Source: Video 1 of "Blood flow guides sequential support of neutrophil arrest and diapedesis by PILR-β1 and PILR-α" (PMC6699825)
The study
The authors ask whether two related receptors on neutrophils, PILR-α and PILR-β1, take part in the recruitment of these cells from blood into inflamed tissue. They made mice lacking one or the other receptor by CRISPR-Cas9 and compared them with wild-type mice.

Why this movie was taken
It is the representative wild-type recording for the intravital microscopy comparison; companion movies show the two knockouts. A male mouse (12–17 weeks) received TNF-α into the scrotum to inflame the cremaster muscle. Two hours later the muscle was exposed and one vessel was filmed in the living animal. Venules 20–40 µm in diameter were chosen; mean blood velocity in the wild-type group was about 1.2 mm/s. Single greyscale panel; no fluorescent marker is mentioned for this movie. Scale bar 20 µm. There are 302 frames; the frame interval is not stated and no clock is printed. In such recordings the authors scored rolling, adherent and extravasated leukocytes.

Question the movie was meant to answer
How do leukocytes behave in and around a TNF-α-inflamed vessel in a wild-type mouse?

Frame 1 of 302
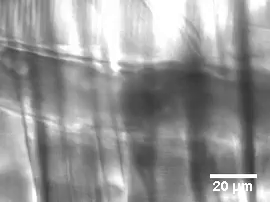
The vessel crossing this exposed cremaster is a venule, the segment where leukocytes normally leave the blood. Its two walls show as fine refractile lines about 25–30 µm apart, and striated muscle fibres cross it nearly at right angles. Red cells fill the lumen but cannot be resolved individually, as expected if blood is moving near the group mean of 1.2 mm/s, so the column appears as a smooth grey.

In other work, TNF-α makes venular endothelium display P- and E-selectin, which catch passing neutrophils and let them roll. Chemokines and selectin signalling then activate neutrophil β2 integrins, which bind endothelial ICAM-1 and arrest the cell before it crawls and crosses the wall. PILR-α, an inhibitory receptor, and PILR-β1, its activating partner, could tune that integrin step. This wild-type animal, with both receptors intact, sets the baseline.

Two hours into inflammation, a few pale, rounded bodies lie inside the upper wall, mainly toward the left end of the vessel, and are probably leukocytes. One frame cannot separate rolling from arrest, and without a marker neutrophil identity is inferred from the early time point. The overlying fibres also obscure the tissue outside the wall, so I cannot yet say whether any cells have already emigrated.

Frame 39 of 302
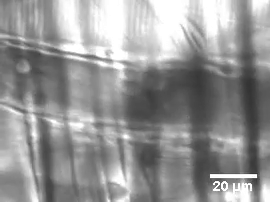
The inflamed endothelium is holding one leukocyte in place while others roll slowly past it toward mid-vessel. The rounded cell at the upstream end, about 6 µm across, stays within 0.5 µm of its site relative to the overlying fibres from frame 1 to 39. It resists the flow, presumably by β2 integrins on ICAM-1, and stays round, with no sign of spreading or crawling.

Another leukocyte slips past it beneath the upper wall in the first few frames, then covers about 20 µm between frames 12 and 39, less than 1 µm per frame. At mid-vessel, a pale cell slows from about 0.7 to 0.2 µm per frame. On the opposite wall, a granular cell advances about 8-10 µm between frames 29 and 35 before becoming indistinct. Red cells stay too fast to resolve, so these cells are being braked at the wall, as selectin bonds do; in other work, partly activated β2 integrins slow rolling further before arrest (PMC8417109).

The muscle drifts in and out of focus, and with no stated frame interval I can give neither rolling speed nor adhesion time. I see no leukocyte crossing the wall.

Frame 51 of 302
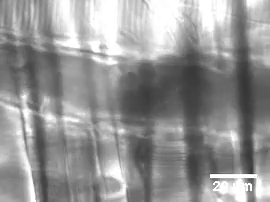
The inflamed venule is still holding its arrested leukocyte while rollers collect at two places along the wall. The arrested cell stays round and keeps its position through frame 49. By frame 51 it is faint, but it has shifted with the muscle and the focus has changed, so this is not evidence of detachment.

The leukocyte rolling beneath the upper wall reaches mid-vessel at about frame 45 and almost stops there. The pale cell ahead of it still creeps downstream, only about 0.2-0.3 µm per frame. Chemokine signals could be engaging their integrins at this spot, though crowding could also slow them.

On the opposite wall, rounded outlines about 7 µm across appear just inside the lumen around frame 43. Granular material in the same stretch includes at least one cell still rolling slowly, behind material that has hardly moved since the earlier roller reached it. This patch therefore probably holds both slow and stopped leukocytes.

A small round body just outside the upper wall moves only with the tissue. It could be an emigrated cell or a fixed structure; I see no cell crossing the wall.

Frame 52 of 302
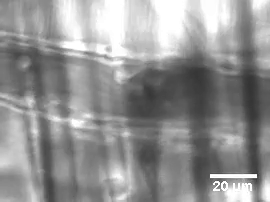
The arrested leukocyte is still bound to the endothelium. It was faint at frame 51 but now shows again as a clear, round body about 6 µm across, displaced by the same 2–3 µm as the wall and overlying fibres. This confirms that its fading was a focus effect, since the muscle striations blur as the vessel wall sharpens. A bond that travels with the wall while blood flows past fits integrin-mediated arrest, though integrins are inferred here. The cell still shows no spreading.

A second pale body, just under the upper wall at mid-vessel, is also easier to see and has shifted about as far as the tissue. It may be another adherent or slow-rolling leukocyte, but one interval cannot distinguish these. The granular material on the opposite wall likewise moves with the tissue, giving no sign of rolling in this step.

The small body outside the wall keeps its place, so emigration remains unresolved. Breathing or muscle twitching probably caused the shift.

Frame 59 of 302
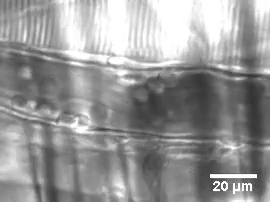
The mid-vessel endothelium lets go of a leukocyte it had braked, while other cells stay bound on both walls. The roller stalled beneath the upper wall is still there at frame 54, about 53 µm along the vessel, then moves on and covers roughly 17 µm by frame 59. The sharply outlined cell at frame 55 is probably this cell passing the cluster. Selectin bonds that break before integrins lock would allow such a pause and release.

Two rounded bodies, each about 6-7 µm across, remain beside it. An elongated body against the wall there, about 10 µm long at frame 59, could be a spreading leukocyte or simply the wall coming into focus.

On the wall opposite the original arrested cell, the granular patch resolves at frame 54 into a row of rounded cells. At least three keep roughly their places through frame 59, including a dark, round cell at the downstream end, so firm adhesion now explains much of the patch. An extra outline just beyond the row at frame 59 is probably a roller.

The original cell remains arrested and round. The body outside the upper wall is clearer and cell-sized, but I see no crossing.

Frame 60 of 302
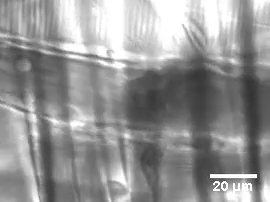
The muscle has moved again and carried the venule with it, and the originally arrested leukocyte has stayed bound. It shifts by about 3 µm, much like the nearby wall, and is still round, about 6 µm across and without visible spreading, so its adhesion withstands both flow and tissue motion.

The row on the opposite wall and the mid-vessel cluster are no longer resolved. Both faded in one step while the walls beside them blurred and other muscle fibres sharpened, so a change of focal depth explains this better than a mass release, although loss of individual cells cannot be excluded. The arrested cell became sharper as the others faded, so it probably sits at a different depth around the vessel's circumference, with leukocytes adhering to more than the two walls seen in profile.

The possible spreading at mid-vessel cannot be tested here. The small body outside the upper wall still follows the tissue, and I see no crossing.

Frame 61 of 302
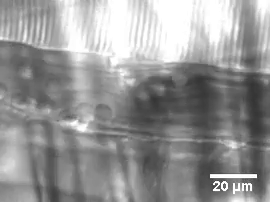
The venule's adherent leukocytes are still there: as their plane returns to focus, rounded cells reappear along the wall opposite the original arrested cell and at mid-vessel. This argues against the mass release I could not exclude at frame 60. Two neighbouring cells, each about 7 µm across, now stand out on the opposite wall, one pale and one darker. The tone difference probably reflects depth rather than cell type. Granular material lines the same wall farther upstream, probably more leukocytes packed together.

The originally arrested cell now looks blurred and irregular, having sharpened while the others faded. That trade-off supports adhesion at different depths around the circumference, so its changed outline is not evidence of spreading.

At mid-vessel, the pair from frame 59 keeps its spacing and site to within about 1 µm. A third cell beneath the upper wall beyond it fits the roller released from this site, about 3 µm farther downstream than at frame 59, so endothelium here holds some cells while passing others on. I see no crossing.

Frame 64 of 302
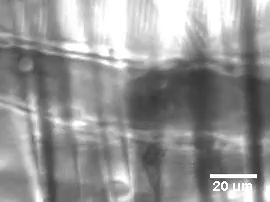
The inflamed venule keeps most of its adherent leukocytes, while one of the cells newly resolved at frame 61 was probably passing. The originally arrested cell becomes round and sharp again by frame 62 and stays so through 64, moving only with the tissue, so its irregular outline at 61 was a focus effect. The mid-vessel pair fades, returns at frame 63 in the same relation to the wall, then dims, which fits continued attachment.

The darker cell on the opposite wall behaves differently: it does not reappear at its site at frame 63, even though the pair and parts of the wall row do. It had stood downstream of the row, so it was probably a roller that moved on; incomplete refocusing could also hide it.

In the muscle beyond that wall, a rounded body about 8 µm across lies between fibres. It has been there since frame 1, so it did not leave the venule during this interval. It could be an earlier emigrant, a cell in a capillary or a resident structure; I saw none cross the wall.

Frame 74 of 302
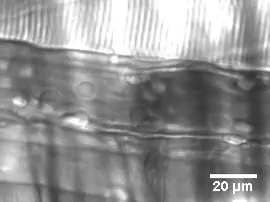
The inflamed venule keeps several leukocytes bound while a fresh group arrives. As the opposite wall comes into focus, a cluster of at least three rounded cells appears near the original arrested cell, and much of it persists from frame 69 to 74. The dark, round cell about 8 µm across seen there at frame 66 occupies the site of the dark cell of frames 54-58. By 74 the same site carries a dome about 11 µm long, so one bound leukocyte, perhaps flattening, explains all three views better than a passing roller. The bright strip beneath it was visible before any cell stood there and is probably part of the wall.

The two mid-vessel cells differ. One keeps its place; its neighbour edges downstream about 2 µm between frames 59 and 74, so it is creeping rather than firmly arrested.

A rounded outline on the opposite wall at frames 72-74, about 16 µm beyond the dark cell of frame 61, may be that cell rolling on. Other pale cells enter at the upstream end from about frame 68, and one outline lies over the lumen at 74. The original cell stays bound, and I see no crossing.

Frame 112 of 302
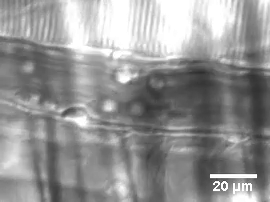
The inflamed endothelium is now rolling several leukocytes at once, and one slow mid-vessel cell lets go. That cell, the creeping member of the pair, slides beneath its fixed neighbour at frames 78-84, then speeds up to about 2 µm per frame and reaches the far end of the vessel by about frame 102. Bonds that had nearly arrested it have given way, while its neighbour, probably held by integrins, stays.

A pale cell enters near frame 79 and advances past the original arrested leukocyte, covering about 28 µm between frames 87 and 112, in uneven steps, before slowing at the mid-vessel site that braked an earlier roller. Two more pale cells roll between the profiled walls at about 1 µm per frame, without a lasting pause, and lie downstream of the dome by frame 112. Red cells stay too fast to resolve. Uneven, slow progress fits selectin bonds repeatedly forming and breaking.

The large bright body at mid-vessel is probably the first roller in contact with the cluster rather than a spreading cell. The original cell remains bound, and the dome on the opposite wall stays fixed. I see no crossing.

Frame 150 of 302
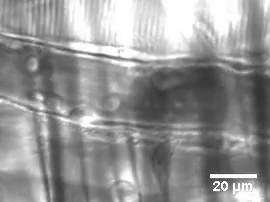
The inflamed venule is now passing leukocytes on rather than keeping them. The two rounded cells near the opposite wall advance together, each covering roughly 28-32 µm between frames 111 and 124, somewhat faster than before. They can still be followed near the downstream end at frames 136-138, with no arrest on the way. Selectin bonds that break before integrins engage would explain this.

The bright mid-vessel cell creeps only about 6 µm between frames 108 and 126, then leaves: it is off its site by 128 although the wall is sharp, and an outline matching it has rolled about 20 µm farther by 138. The fixed cell beside it stays. Mid-vessel endothelium can therefore brake a leukocyte for many frames without keeping it.

Another cell drifts past the original leukocyte between about 128 and 138. At 146-150 a rounded cell moves about 10 µm just past the dome, a faster roller.

The original cell stays bound and round. A cell upstream of the dome also keeps its place, its outline clearest from 131 to 144. The dome neither crawls nor flattens further. The round body in the muscle moves only with the tissue, and I see no crossing.

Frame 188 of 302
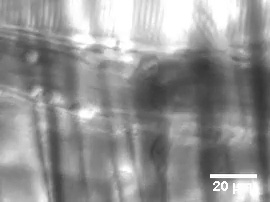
The inflamed endothelium is progressively slowing a leukocyte, the clearest case of braking so far. A rounded cell rolling beneath the upper wall covers about 14 µm between frames 156 and 163, 8 µm more by 169, but only 2-3 µm between 175 and 182, as it reaches the mid-vessel site that held earlier rollers. Selectin bonds probably brake it while chemokine signals begin to engage its integrins, though crowding by the cell already fixed there could also slow it. It edges on by 188, so I would not call it arrested. Flow streaks bend inward around this site at frames 175 and 182, as expected where bound cells protrude into the lumen.

A second cell follows along the same wall, covering about 35 µm between its entry near frame 168 and 182. Another reaches the upstream cluster on the opposite wall at about 1.8 µm per frame. The roller past the dome was carried on downstream by 158, at several µm per frame, a contact too weak to brake it much.

The original cell, the cell upstream of the dome and the fixed mid-vessel cell remain bound; the blur at 188 is a focus shift. I see no crossing.

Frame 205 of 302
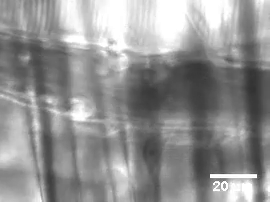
The endothelium keeps recruiting rollers, and one of them climbs over a leukocyte already bound on the opposite wall. A pale cell just past the original arrested leukocyte at frame 194 drifts toward mid-vessel, covering roughly 19 µm by 205. It slows on the way, from nearly 3 to little more than 1 µm per frame, as expected if selectin bonds, and perhaps partly engaged integrins, brake it. A second cell ahead of it under the upper wall also edges downstream into the mid-vessel site.

On the opposite wall, the cell that entered near frame 178 has rolled to a place just upstream of the dome by 194-198. By 202-205 a rounded outline stands on the dome's lumen side instead. The roller has probably moved onto it, which would bring the two leukocytes into contact through PSGL-1 and L-selectin, although overlap in depth could look the same. The dome's taller shape therefore does not show that it has changed form.

The original cell remains bound. The small body outside the upper wall keeps its place; I see no crossing.

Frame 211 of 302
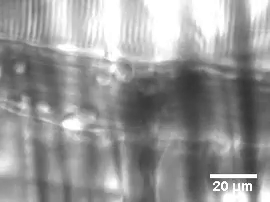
The leukocyte on the dome is still moving, so contact with a bound cell has slowed it but not captured it. The rounded outline stands over the dome's bright base at frames 205-207, shifts about 3 µm downstream by 209, and a rounded body lies on the dome's downstream flank at 211. Weak, reversible bonds between leukocytes could slow a passing cell in this way, but the endothelium beside the dome could do the same. The brief loss of outline at frame 210 coincides with defocus.

The original arrested cell and the cell upstream of the dome stay within about 1 µm of their sites. At mid-vessel, the pale roller now creeps only about 3 µm downstream, consistent with very slow rolling. The sharply outlined cell about 7 µm across beside it at frames 210-211 is already visible at 206; it is probably the roller that came along the upper wall, now nearly stopped. Two rollers are therefore being braked at the same site.

The bodies outside the vessel show no independent movement while visible, and I see no crossing.

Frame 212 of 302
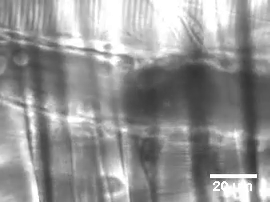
The inflamed endothelium keeps its bound leukocytes as the muscle carries the venule about 4 µm and changes its focal depth. The original arrested cell moves with the adjacent wall and is still round, now with a clear rim. The pale mid-vessel cell and its sharply outlined neighbour from frame 211 also shift with the wall, so both are bound or very slow rather than fast passers, though one step cannot settle which.

On the opposite wall, the dome now appears as a thin bright strip with small pale bodies above it. Because the nearby muscle fibres sharpened in the same step, defocus explains this better than flattening or release, and the roller crossing the dome cannot be followed in this step.

The body outside the upper wall and the rounded body between fibres are visible again. A third rounded outline, about 8 µm across, shows just outside the opposite wall past the dome, but textured tissue has occupied that spot since the first frames, so it is not a newly emigrated cell. I see no crossing.

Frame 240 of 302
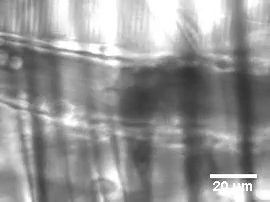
The endothelium brings one roller to a near stop while others leave or arrive. At mid-vessel, a pale cell that matches the roller past the original leukocyte at frame 194 moves about 6 µm between frames 222 and 230, then only about 2 µm by 239, settling beside another rounded cell. This is the clearest passage from rolling toward arrest, as expected when integrins take over from selectins, though a gap in focus leaves some risk of confusing neighbours.

On the opposite wall, a rounded cell emerges beyond the dome by frame 214 and rolls about 30 µm farther by 239. It is probably the cell that crossed the dome, so that contact did not hold it. Another enters near 222, rolls about 20 µm by 229, then slows against the dome's upstream side by 237.

A pale cell enters near frame 213, passes the original leukocyte at about 217-221, and keeps rolling between the profiled walls, moving about 5 and then 13 µm from 231 to 240.

The original cell stays bound and round. A second cell just upstream of it narrows the gap from about 6 to 5 µm between 231 and 240, an even slower roller. Bodies outside the wall move only with the tissue, and I see no crossing.

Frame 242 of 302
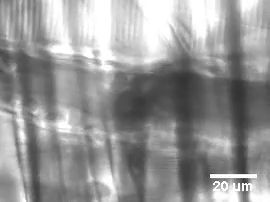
The inflamed venule is still holding leukocytes at several depths, and the mid-vessel cluster that faded at frame 240 has not simply left. At frame 241 both walls sharpen, and the cell that slowed at mid-vessel stands out again beside its neighbour beneath the upper wall, the two keeping the spacing they had at 239. Defocus therefore explains that fading. A third rounded cell lower in the lumen, about 6 µm across, is probably the roller, now about 3-4 µm farther downstream, consistent with selectin-supported rolling.

On the opposite wall, an oval about 8 µm wide rests against the dome's upstream side, where the cell that entered after frame 222 slowed. Farther along, a pale body on the same wall is probably the cell that crossed the dome earlier.

By frame 242 the muscle has shifted about 3-4 µm and focus is lost. The original arrested cell, which kept its site through 241, is poorly resolved, so this is not evidence of release; likewise, the dome's angular outline is not spreading. I see no crossing.

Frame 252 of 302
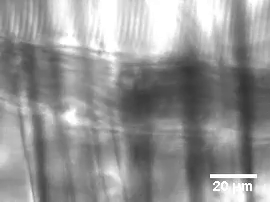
The inflamed endothelium is still holding its bound leukocytes while two rollers move on. When focus returns at frame 245, the original arrested cell is back at its site, still round through 249, so its loss at 242 was defocus. The slow cell that had paused just upstream of it resumes rolling: a track beneath the upper wall leads past the original cell, which looks dark and irregular at 250 as the other slides by, and is about 10 µm beyond it by 252. Contact between them did not lead to lasting capture.

At mid-vessel, two rounded cells, each about 7-8 µm across, keep the same spacing and wall position from 243 to 250, which favours adhesion. The lower roller has left them, covering about 35 µm between 241 and 248, as if its bonds had largely given way.

The cell on the dome's upstream side resolves as a dark-rimmed oval at 245. Flow streaks arch over the dome at 250 and slope back toward the wall beyond it at 252, probably red cells deflected around the protruding leukocytes.

By 252 the muscle has shifted about 3-4 µm, blurring the pair. I see no crossing.

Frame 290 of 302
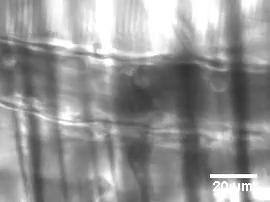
The inflamed endothelium is turning over its leukocytes again: rollers are braked at mid-vessel while the opposite-wall cluster loses a cell. The cell that slipped past the original leukocyte slows to just under 1 µm per frame beneath the upper wall and reaches mid-vessel by about 283, and another follows it along the same path. One of the two mid-vessel cells, held from about 230 to 256, is no longer there when the wall is sharp at 271; its neighbour keeps its site through 290, supporting firm adhesion.

At frame 258 a rounded, dark-rimmed body about 7-8 µm across stands on the dome. By 271 the mound is low although the wall is sharp, and a similar cell lies roughly 14 µm downstream. It has moved on another 3-4 µm by 277 and about 14 µm from its 271 site by 284. A leukocyte probably left the dome and resumed rolling, although a separate roller plus a focus change would look similar up to 267. The low mound is the bright strip that predates the dome.

The original cell stays at its site. Farther downstream, a rounded cell about 8 µm across appears under the upper wall at 288 and shifts about 4 µm by 290, probably another roller. I see no crossing.

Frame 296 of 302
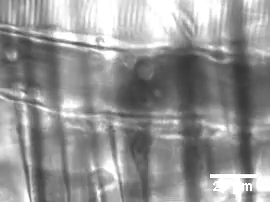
The inflamed endothelium keeps its firmly bound leukocytes while briefer contacts turn over beside them. The rounded cell beneath the upper wall far downstream at frame 290 is no longer distinct by 294 and 296, when the wall is sharp, so it was probably carried on before integrins could arrest it; a depth change could still hide it. The paler cell farther upstream along that wall has not vanished: a faint track continues to mid-vessel at about 1 µm per frame, slow rolling along the path that other cells have taken. On the opposite wall, the cell that left the dome region has also moved farther downstream by 296.

The original arrested cell and the mid-vessel cell, about 7-8 µm across, instead shift with the small body outside the wall, to within about 1-2 µm, as the muscle moves. Both stay round and sharpen by 296, as expected of adhesion without visible spreading.

The dome remains a low bright strip, so the rounded cell above it has not obviously been replaced. Bodies outside the vessel move only with the tissue, and I see no crossing.

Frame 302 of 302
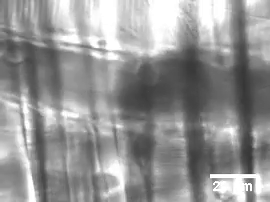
The inflamed venule ends the recording still holding its firmly bound leukocytes. The original arrested cell and the mid-vessel cell stay within about 1-2 µm of their sites, measured against the overlying tissue. They switch from pale to dark-rimmed as focus changes, so the original cell's broader outline at frame 302 is not spreading. At frames 299 and 301, fine flow streaks run along the lumen, so blood still passes these cells and their adhesion, probably through β2 integrins on ICAM-1, is resisting shear. The strip left where the dome stood blurs and its wall appears displaced, but this reverses with focus, giving no evidence of dilation.

The last roller beneath the upper wall reaches the mid-vessel site near frame 300, where earlier cells were braked. Across the movie, this wild-type venule combines lasting adhesion of a few cells with slow rolling of many, all of it downstream. Some rollers paused and then left, and one seemed to settle for a time. Bodies outside the wall move only with the tissue and were there from the first frames. I saw no crossing, so they may have emigrated before filming or be resident cells; PILR's contribution requires comparison with the knockouts.

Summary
TNF-α-inflamed endothelium slows many leukocytes into a roll and keeps only a few. In other work, P- and E-selectin support rolling, partly activated β2 integrins slow it, and fully activated ones binding ICAM-1 produce arrest (PMC8417109); none is labelled here. One rounded leukocyte, about 6 µm across, keeps its upstream site from frame 1 to 302, moving only with the muscle. Another at mid-vessel and at least one on the opposite wall also hold for long stretches.

More than a dozen rollers pass them, all downstream, mostly at about 1-3 µm per frame, while red cells stream by too fast to resolve. Several brake at the same mid-vessel site (45-54, 107-127, 169-188). Two of these then leave (54-61, 127-138), and a nearly stopped cell there also lets go (78-102). One roller seems to settle from about 230 to 256. Losses at 60-61 and 242-245 were defocus. No cell visibly crosses the wall.

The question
The movie answers this for two of the three behaviours. Rolling is well supported: cells can be followed in succession at 12-39, 79-138, 146-205, 213-248 and 243-300, although focus changes leave some risk of confusing neighbours. Adhesion is clear: the original cell is recognisable at frames 60, 150, 240 and 302. It is also reversible in some cells, which pause for many frames and roll on. Extravasation is not shown: the bodies outside the vessel are present from early frames and move only with the tissue, so they could be earlier emigrants or resident cells. Without a marker or frame interval, neutrophil identity, rolling speed and adhesion time stay unknown. PILR's role needs the knockout movies.

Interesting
1. One mid-vessel stretch brakes successive rollers. Confidence is high for the slowing, low for its cause: a patch rich in selectin, ICAM-1 or chemokine, crowding by the bound cell there, or disturbed flow could each do it. Imaging labelled E-selectin, ICAM-1 and CXCL1 along the same wall would test this.

2. Bound leukocytes do not seem to capture the rollers that touch them. One cell appears to cross the opposite-wall dome and roll on (194-239), another leaves there later (258-296), and one pauses beside the original cell before passing it (230-252). In other work, L-selectin supports small, reversible rolling clusters in TNF-treated cremaster venules (PMC5437312). Confidence is moderate for passage, low for L-selectin's part. Confocal imaging with and without L-selectin blockade would help.

3. The original cell stays round without visible crawling throughout. It might be arrested but incompletely activated, or the recording might be too short. Confidence is high for absent crawling, low for the cause. Longer timed imaging with integrin-activation reporters or Mac-1 blockade would help.

